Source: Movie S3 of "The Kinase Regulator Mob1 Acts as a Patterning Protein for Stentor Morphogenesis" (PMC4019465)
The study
The authors set up RNA interference by feeding in Stentor, giving the cells bacteria that express double-stranded RNA, and use it to test what the conserved kinase co-activator Mob1 does in cell shape, division and regeneration. An untreated extended cell is about 1 mm long and wine-glass shaped, with a band of cilia (the oral apparatus) around the wide anterior and a holdfast at the narrow posterior, used for transient attachment.

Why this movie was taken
It is one of three matching movies of live cells fed different Mob1 constructs (full-length 40–672, first half 40–356, second half 326–672). Here all cells were fed the second-half vector for 5 days. Single-panel brightfield on a stereoscope, in a nine-well spot plate; no fluorescent marker. Scale bar 500 µm. The printed clock starts at 0 and seems to read about 58 s at the end (last digits hard to read). No control cells are stated to be in this movie.

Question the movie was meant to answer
What do living cells look like after 5 days on the second-half construct, and how does this compare with the other two constructs?

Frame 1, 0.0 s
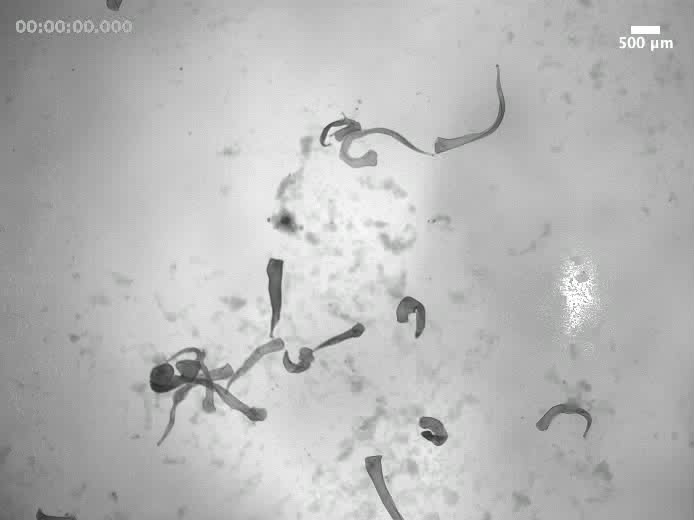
Each dark body is one Stentor, a single cell whose shape is built by its cortex. Longitudinal microtubule ribbons extend and hold the cell, calcium-triggered contractile fibres (myonemes) can shorten it within milliseconds, and cilia drive swimming and feeding. Normally this gives one polarised axis, tapering from the wide oral end to the holdfast. Mob1 activates NDR/LATS-family kinases in other eukaryotes, linking polarity to division. Here the second-half double-stranded RNA should have lowered Mob1 for five days; because this construct barely overlaps the first half, a matching phenotype would argue against an off-target effect.

The cells are already abnormal, though still polarised. Many keep a broad end and a tapering tail, but the body between is drawn into a long tube. The slender L-shaped cell measures roughly 2 mm along its curve, about twice an untreated extended cell, while the straight upright cell is about 1.3 mm. Several others bend into hooks or C-shapes, and some lie tangled in a cluster. Loss of Mob1 has probably disturbed control of body proportions and the straight axis, with varying severity. Some bending could be momentary posture, which the coming motion can test; without controls here, the comparison rests on known normal shape.

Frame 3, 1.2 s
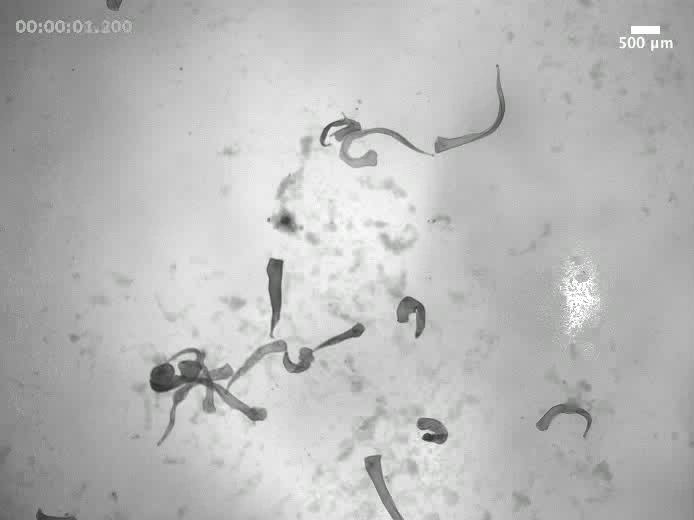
Most of these cells hold both position and shape for the whole 1.2 s. None shows a myoneme contraction, which would shorten a cell abruptly, so the very long bodies are still extended and the hooks are held longer than a brief twitch. That modestly favours bends sustained by the cortex, though a second is too short to rule out a slow posture.

Two cells do move. The small C-shaped cell at lower centre turns slightly while keeping its curl, as expected if cilia are rotating an already curved body; a small change in the curl itself would look similar. Beside the tangled cluster, the pale tubular cell sways its broad end by less than 100 µm toward the hooked neighbour while its narrow end stays near the cluster, probably pivoting on a holdfast or on the tangle. The stillness of the others could mean attachment or weak propulsion; this interval cannot separate them.

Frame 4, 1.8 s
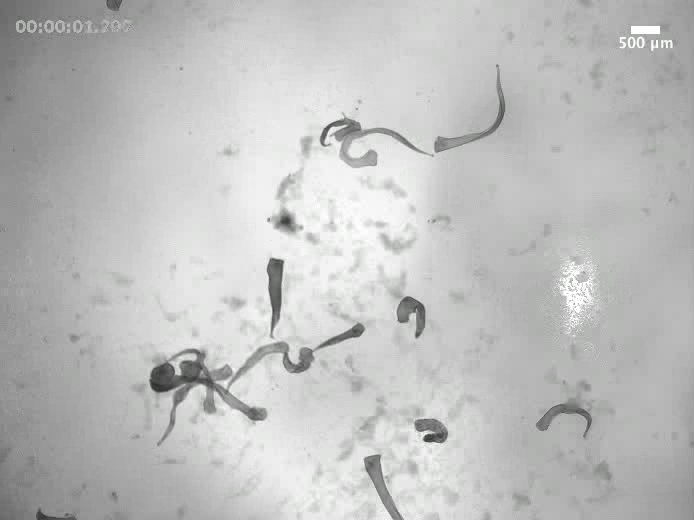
The cells stay extended, and most hold their shape. None shortens abruptly, so there is still no sign of a myoneme contraction, and the long tubes, the broad hook and the arched cell keep their outlines. This only slightly strengthens the case for cortex-held bends, because the printed clock advances by just 0.6 s.

The small C-shaped cell is again the clearest mover. Its outline becomes a little wider and flatter, by a few tens of micrometres, while the curl persists. Ciliary beating is probably rolling a bent body in place, though slight flexing of the cell could look the same in projection. The pale tubular cell's broad end edges a little further toward its hooked neighbour until the two meet or overlap; in one plane of view this cannot show whether they touch, and neither cell responds.

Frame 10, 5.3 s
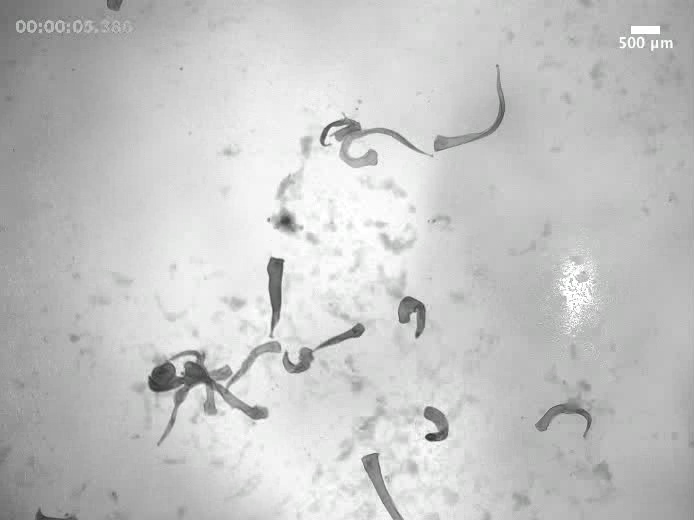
The small C-shaped cell now changes its apparent curvature. From about 3.5 s its upper arm swings up while the other end stays nearly in place, and the tight curl opens into a crescent. Turning flat in the field would have carried both ends round together, so I soften the earlier notes: the cell is either rolling out of plane under ciliary drive or partly uncurling, and its bend may be less fixed than I suggested. The change takes more than a second, far slower than myoneme contraction.

The pale tubular cell draws its broad end back from the hooked neighbour after about 4.1 s, opening a gap of roughly 100 µm. This shows they are two separate cells with no lasting join there. Its narrow end stays at the cluster, fitting a tethered body swayed by cilia or cortical flexing.

The long tubes, broad hook and arched cell hold their forms, so these bends now outlast five seconds.

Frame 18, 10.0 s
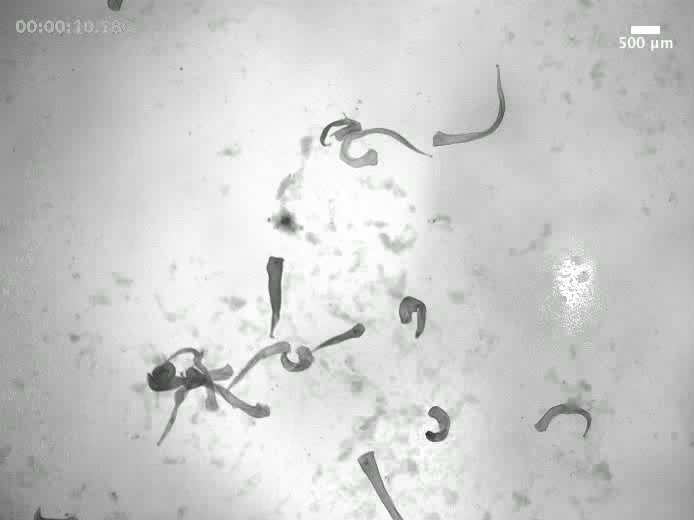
The tethered cells are swaying their broad oral ends while their narrow ends stay put, as ciliary thrust on an anchored body would produce, though slow cortical flexing could contribute. The pale tubular cell swings back, mostly between 7 and 8 s, closing the gap until its tip meets or overlaps its hooked neighbour. The cone-shaped cell near the lower edge also swings its broad end sideways by under 100 µm. Touch can trigger myoneme contraction in Stentor, but neither cell of the pair shortens; the contact may be too gentle, or they may only overlap in depth.

The hooked neighbour then shows a more open, ring-like loop by 10 s. The small crescent cell, after about 8.2 s, returns to a clearer, slimmer C. This return favours rolling of a still-curved body over lasting uncurling, but active flexing remains possible.

The slender L-shaped cell is bending too, very slowly: its broad end creeps about 80 µm while its tail stays fixed, tightening the L slightly. The long tubes and arched cell keep their overall form for ten seconds, so their shapes are not brief twitches, but they could still be slow postures.

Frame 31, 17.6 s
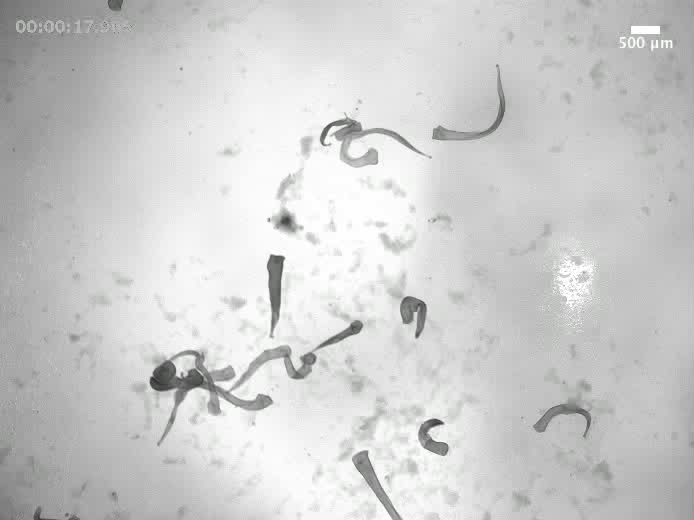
The small C-shaped cell now turns as a unit, probably because its cilia are driving a body whose bend is held by the cortex. Between 10 and about 14 s its darker end and the opening of the C swing clockwise together through roughly half a turn, and then the turning slows. The curl tightens and loosens only modestly, so my earlier suggestion of uncurling looks less likely, although some flexing or tilt is still possible. A lasting asymmetry would make propulsion circle rather than go straight, and the cell is displaced only about 260 µm, less than half its own span. Circling alone is not a defect, because normal trumpet-shaped Stentor also swim slowly round in circles (PMC9663998).

The hooked neighbour behaves differently. Its ring-like loop opens after about 12 s into a V with a knobbed end, beside the pale cell's broad end. Rolling or slow cortical bending could each do this; it is too gradual for myoneme contraction.

One cell in the cluster swings its broad end by almost 200 µm, and the cone-shaped cell by about 100 µm, again pivoting on their narrow ends. The slender L-shaped cell tightens its bend by a further 120 µm at the broad end, too slowly to catch the eye, while the arched cell hardly changes.

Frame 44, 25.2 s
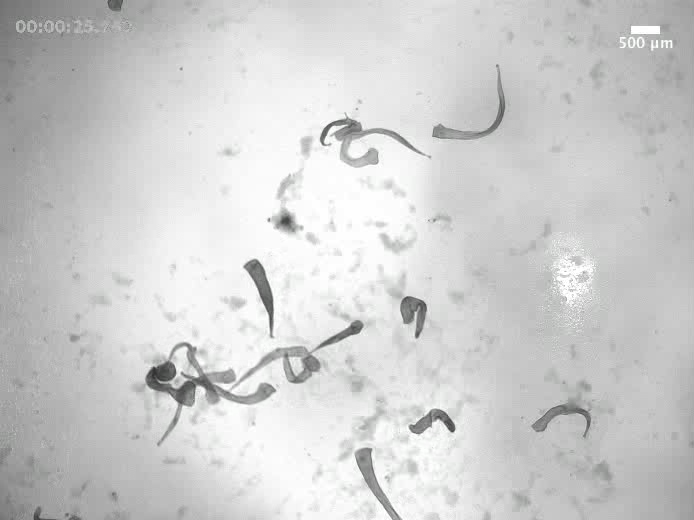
The upright cell near the centre, nearly still for about 20 s, now swings its broad oral end about 400 µm sideways, mostly after 22 s, while its narrow tip stays in place. This points to an attached holdfast and a working motile apparatus, so its stillness was not simple loss of propulsion. The body also bows, suggesting cortical bending as well as ciliary thrust. It stays extended at about 1.4 mm.

In the cluster, a dark cell whose broad end was hidden among its neighbours swings that end out between about 18 and 21 s, over several hundred micrometres, and shows it as a wide funnel. The oral end therefore keeps its normal flare and can still be moved about.

The small C-shaped cell turns clockwise by about a quarter turn until 21 s, then appears as a shallow S and finally an angular arch. A flat, rigid C could not project as an S, so the cell is either twisted in three dimensions and rolling, or actively flexing; my rigid-turning account was too simple.

The pale tubular cell's broad end reaches across its hooked neighbour, whose knobbed end broadens without either contracting. The large hook and arched cell change little.

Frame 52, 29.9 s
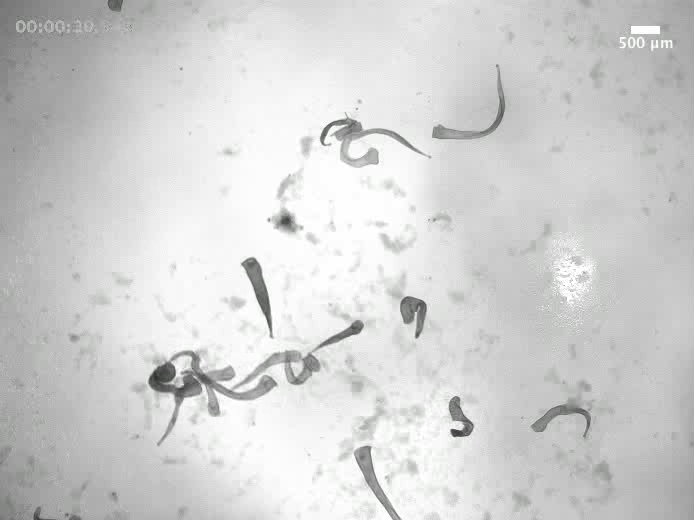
The small bent cell is now swimming as well as turning, so its cilia can propel it even though its body is not straight. After about 26 s it travels roughly 450 µm, toward the arched cell, while its axis swings clockwise by about a quarter turn. The bend seems to make its path turn rather than stop progress. Its darker end stays curled, but the outline passes from arch to smooth comma to a hooked S by 29.3 s. A twisted body rolling as it swims would produce this sequence, with active cortical flexing still possible.

Tethered cells keep probing. The pale tubular cell draws its broad end back by about 200 µm by 27.6 s, still overlapping its hooked neighbour, then begins to reach out again; one cell in the cluster extends its broad end clear of the tangle by about 200 µm. The upright cell holds its new orientation and bows slightly less. No cell visibly contracts, and the large hook, arched cell and long tubes keep their overall forms to 30 s.

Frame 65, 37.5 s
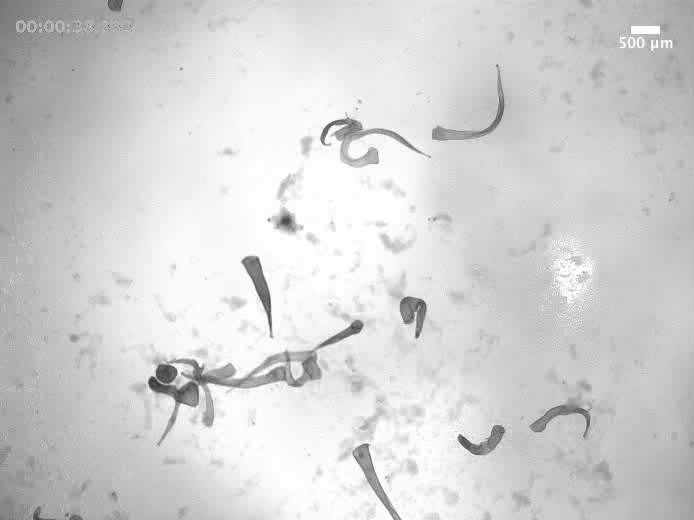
The small bent cell now unfolds in view. Between 29.9 and 34 s its paler end swings clockwise by about a quarter turn while the darker end stays nearly in place, and the hooked S passes through a C and a U to a shallow crescent roughly 850 µm across. It then keeps this form for over 3 s with little travel. Rolling of a twisted body could produce the sequence, but such a sustained opening makes slow cortical extension more likely than I suggested. The bend persists, so the cell still has no straight axis.

In the cluster, one cell straightens and reaches its broad end roughly 200 µm toward the pale cell and hooked neighbour, overlapping them by the end. The pale cell also stretches its broad end a further 240 µm or so across the hooked cell. The hooked cell's knob now looks flared, probably an oral end turned into view, and the dark funnel-ended cell in the tangle shifts its wide rim again. None visibly contracts. The large hook, arched cell and long tubes keep their overall forms past 37 s.

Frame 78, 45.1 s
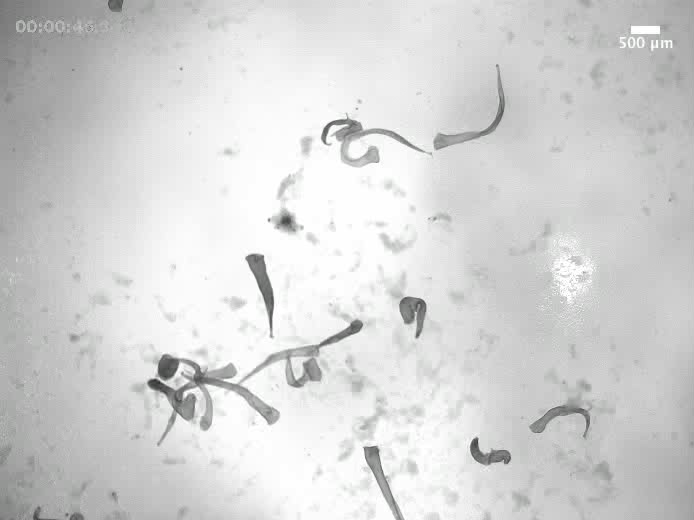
The cortex of even the longest cell bends reversibly, although its overall form persists. The slender cell had crept slowly into a tighter L over the first 25 s, its broad end moving about 260 µm; from about 43 s that end swings back by roughly 130 µm, faster than before, while its narrow tail stays put, bringing it near its starting position. This fits ciliary thrust or local cortical flexing in a living cell rather than a rigid tube.

The cell that reached from the cluster now sweeps away from the hooked neighbour, its broad end travelling roughly 800 µm, mostly before 43 s, with its base held in the tangle. Their overlap was therefore not a lasting attachment. Beside it, a rounded dark end seen face-on turns onto its side and appears as a barrel-shaped broad end, probably an oral disc swung into profile. The cone-shaped cell also pivots, by nearly 200 µm.

The small bent cell recurls from crescent to tight C by 40 s, then its opening turns clockwise as it reopens into a hooked S. The opening I took as slow extension was thus reversible, so rolling of a twisted body and active flexing both remain possible. The large hook and arched cell hardly change.

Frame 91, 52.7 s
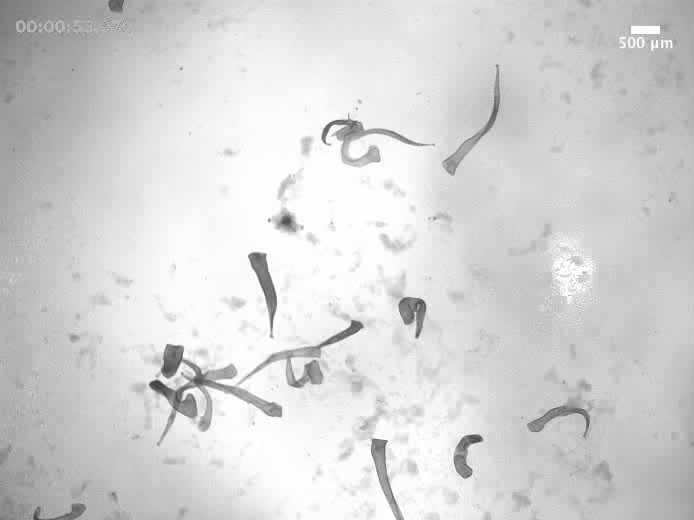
The slender L-shaped cell now largely unbends, so its sharp curve was a slow posture rather than a fixed bend. Its broad end sweeps roughly 500 µm, mostly before 49 s, while the narrow tail stays put; the L-shape becomes a shallow S. The cell remains about 2 mm long, so the elongation outlasts the bend. Ciliary thrust on an anchored body, with cortical flexing, would explain this. In passing, its broad end meets or overlaps a neighbour's tail tip, but neither cell contracts.

A further cell, until now mostly beyond the lower edge of the field, begins to raise a broad, flared end into view after about 46 s, advancing some 140 µm. The cone-shaped cell likewise pushes its rim about 150 µm further. Broad ends are thus being swung or extended in several cells at once.

The small bent cell goes from hooked S to crescent by 49 s, then curls one end into a C, shifting a few hundred micrometres. It remains bent throughout, by rolling, flexing or both.

In the cluster, the barrel-shaped broad end swings upright, away from the tangle, so anterior widening is preserved. The large hook and arched cell change little.

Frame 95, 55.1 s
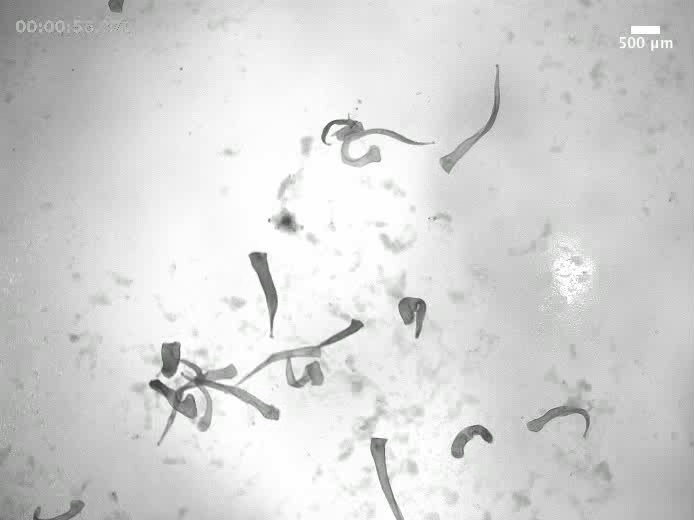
The small bent cell is turning and drifting with its curl almost unchanged, as expected if cilia drive a body whose curvature is held, at least for now, by the cortex. Over these 2.4 s its C swings steadily clockwise by roughly 40°, and the cell moves about 280 µm toward the centre of the field. The distance between its ends shortens only slightly. Its earlier opening and recurling mean the bend need not be rigid, though rolling of a twisted body could also have produced them. A faint pale line crosses its mid-body, as it did in several earlier views; this could be a crease on the bent cortex or part of an oral band, and is not enough to call a division furrow.

The slender cell's fast sweep is over: its broad end drifts back only some 70 µm while its tail stays anchored, and it keeps its shallow S and great length. Two broad ends in the cluster shift by about 50 µm, and the cell at the lower edge raises its flared end another 70 µm. The large hook, arched cell and upright cell nearly hold still, and no cell visibly contracts.

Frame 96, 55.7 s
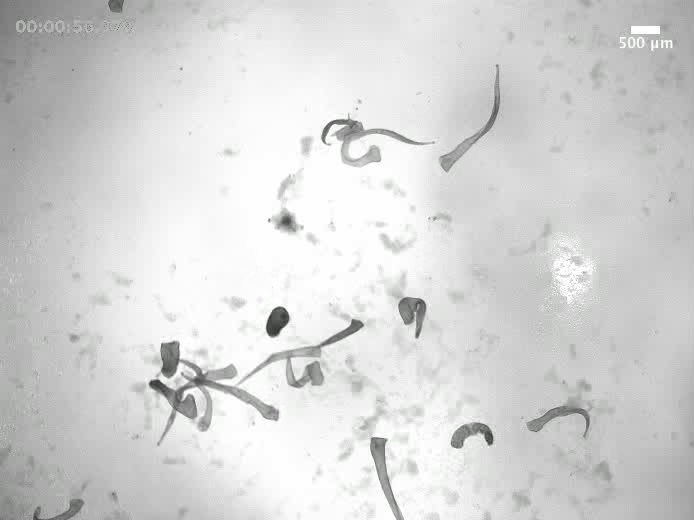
The upright cell near the centre has contracted, the first clear myoneme contraction in this movie. Within about 0.6 s it shortens from roughly 1.5 mm to a dark ovoid about 600 µm long. The ovoid lies where the narrow tip was, so the broad end was pulled down toward a holdfast that apparently stayed attached. It looks darker because the same pigmented cytoplasm now lies in a shorter, thicker body.

In Stentor, calcium triggers the myonemes, and untreated trumpet-shaped cells contract with time constants of about 2 and 16 ms (PMC9663998), too fast to resolve here; re-extension by the microtubule ribbons takes much longer. This cell therefore keeps a working contractile system after five days on the construct, and its earlier length was not due to lost contractility. No neighbour is seen to touch it and the other cells stay extended, so the trigger was probably spontaneous or local.

The small bent cell turns clockwise by a further 20–25°, still curled.

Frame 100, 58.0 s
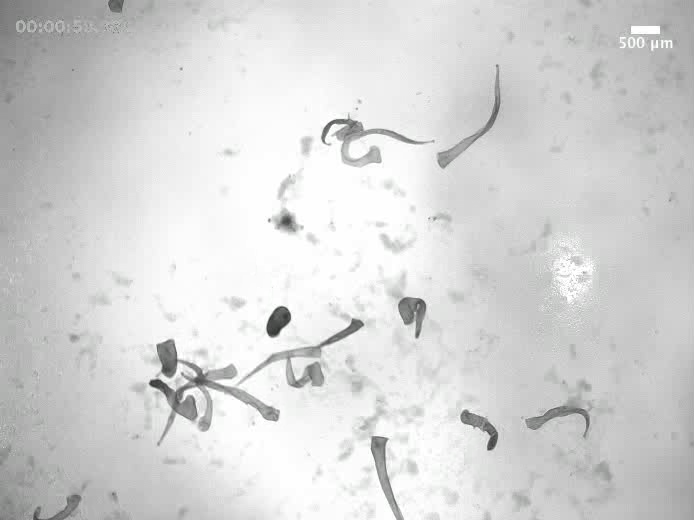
The contracted upright cell stays a dark ovoid about 600 µm long, with only a slight change in tilt over 2.3 s and at most some 20 µm of lengthening. That fits the fast-down, slow-up asymmetry of Stentor: untreated contracted cells regain a cone or trumpet shape with time constants of about 16 to 40 s (PMC9663998). Whether this cell regains its long shape lies beyond the record.

The small bent cell changes form again. Its paler end swings up and over, clockwise by roughly 50°, while the darker end stays nearly in place, and the C opens into a shallow S. The same twisted-body rolling or active flexing could explain it. The pale line and small bumps at mid-body persist, more like a surface ridge or ciliary band than a furrow.

Other attached cells make only small moves of up to about 100 µm: the arched cell lifts its broad end, the slender cell begins to bend back, and the cell at the lower edge raises its flared end further. After nearly a minute, swimming, anchoring and contraction all persist, while excessive length and bent axes remain, which suggests that Mob1 loss mainly disturbs body form. Comparison with the other constructs needs their movies.

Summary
Each Stentor is one cell: cortical microtubule ribbons extend it, myonemes shorten it, and cilia move it. After five days on the second-half Mob1 construct, these cells still have a broad end and a narrow tail, but many are overlong or bent from the first frame. The slender L-shaped cell measures about 2 mm.

Anchored cells swing their broad ends about their tails: a dark cluster cell uncovers a wide funnel at 18–21 s, the upright cell swings after 22 s, and another cluster cell sweeps about 800 µm at 37–43 s. The slender cell slowly tightens its L over the first 25 s, then swings back after 43 s and largely unbends by 49 s without shortening. A cell at the lower edge raises its flared end into view after 46 s. The small bent cell turns from 10 s, swims nearly 500 µm after 26 s, and passes repeatedly between C, S and crescent forms by rolling, flexing or both. The large hook and arched cell stay curved throughout, although the arch widens gradually from about 1.0 to 1.2 mm. At about 55.7 s the upright cell contracts from 1.5 mm to a 600 µm ovoid and stays short to the end. Motility, anchoring and contractility therefore persist in at least some cells; proportions and axis are what look disturbed. (Times follow the frame labels; where legible, the printed clock runs about 2% later.)

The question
Largely, for appearance. After five days on the second-half construct, living cells range from moderately long tapered forms (upright cell, 1.3 mm at 0.0 s) to a roughly 2 mm tube (0.0–58.0 s), with a hook and an arch that never straighten here; 52.7 s separates lasting length from reversible bending. The companion movies allow a comparison. Cells on the first-half construct (Movie S2) are also long, often bent tubes, so two nearly non-overlapping constructs give the same kind of cell, which argues against an off-target effect. Cells on the full-length construct (Movie S1) are further changed: many carry several tail-like projections, and its caption calls all of them medusoid. No unambiguous cell of that kind appears here, though the cluster is hard to resolve. The half constructs therefore look like an earlier or milder state at the same day, perhaps from slower or weaker knockdown. Published accounts describe both elongated, curved cells and cells with multiple posteriors after Mob1 RNAi (PMC4019467). One minute cannot show how the shape arose, and none of the three movies shows untreated cells or Mob1 levels.

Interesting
First, excess length and bending may be separable. The slender cell tightens and then loses its sharp curve by 52.7 s yet stays about 2 mm long, while the large hook keeps its bend. Perhaps elongation is a lasting cortical change and bending partly posture. Moderate confidence; track single cells for hours against controls and stain microtubule ribbons after fixation.

Second, several tails converge on one point in the cluster (clearest at 52.7 and 58.0 s). This could be holdfasts sharing a site, tangling, or one cell with several branches. Independent swinging of broad ends favours separate cells, but the junction is unresolved. It matters because multiple posterior poles are the later Mob1 phenotype (PMC8511388). Low confidence; isolate the cluster and image it at high magnification, with nuclear staining.

Third, the small bent cell carries a pale line at mid-body (near 21 s, and 45–58 s) and small bumps, perhaps a crease, a displaced oral band or a new oral primordium. In other Mob1 RNAi cells the first defect is a misplaced new oral apparatus, followed by a new posterior opposite it (PMC8511388), so this cell might be about to change class. Low confidence; stain cilia and basal bodies, and follow the cell for hours to see whether oral structures, a second tail or a furrow form.

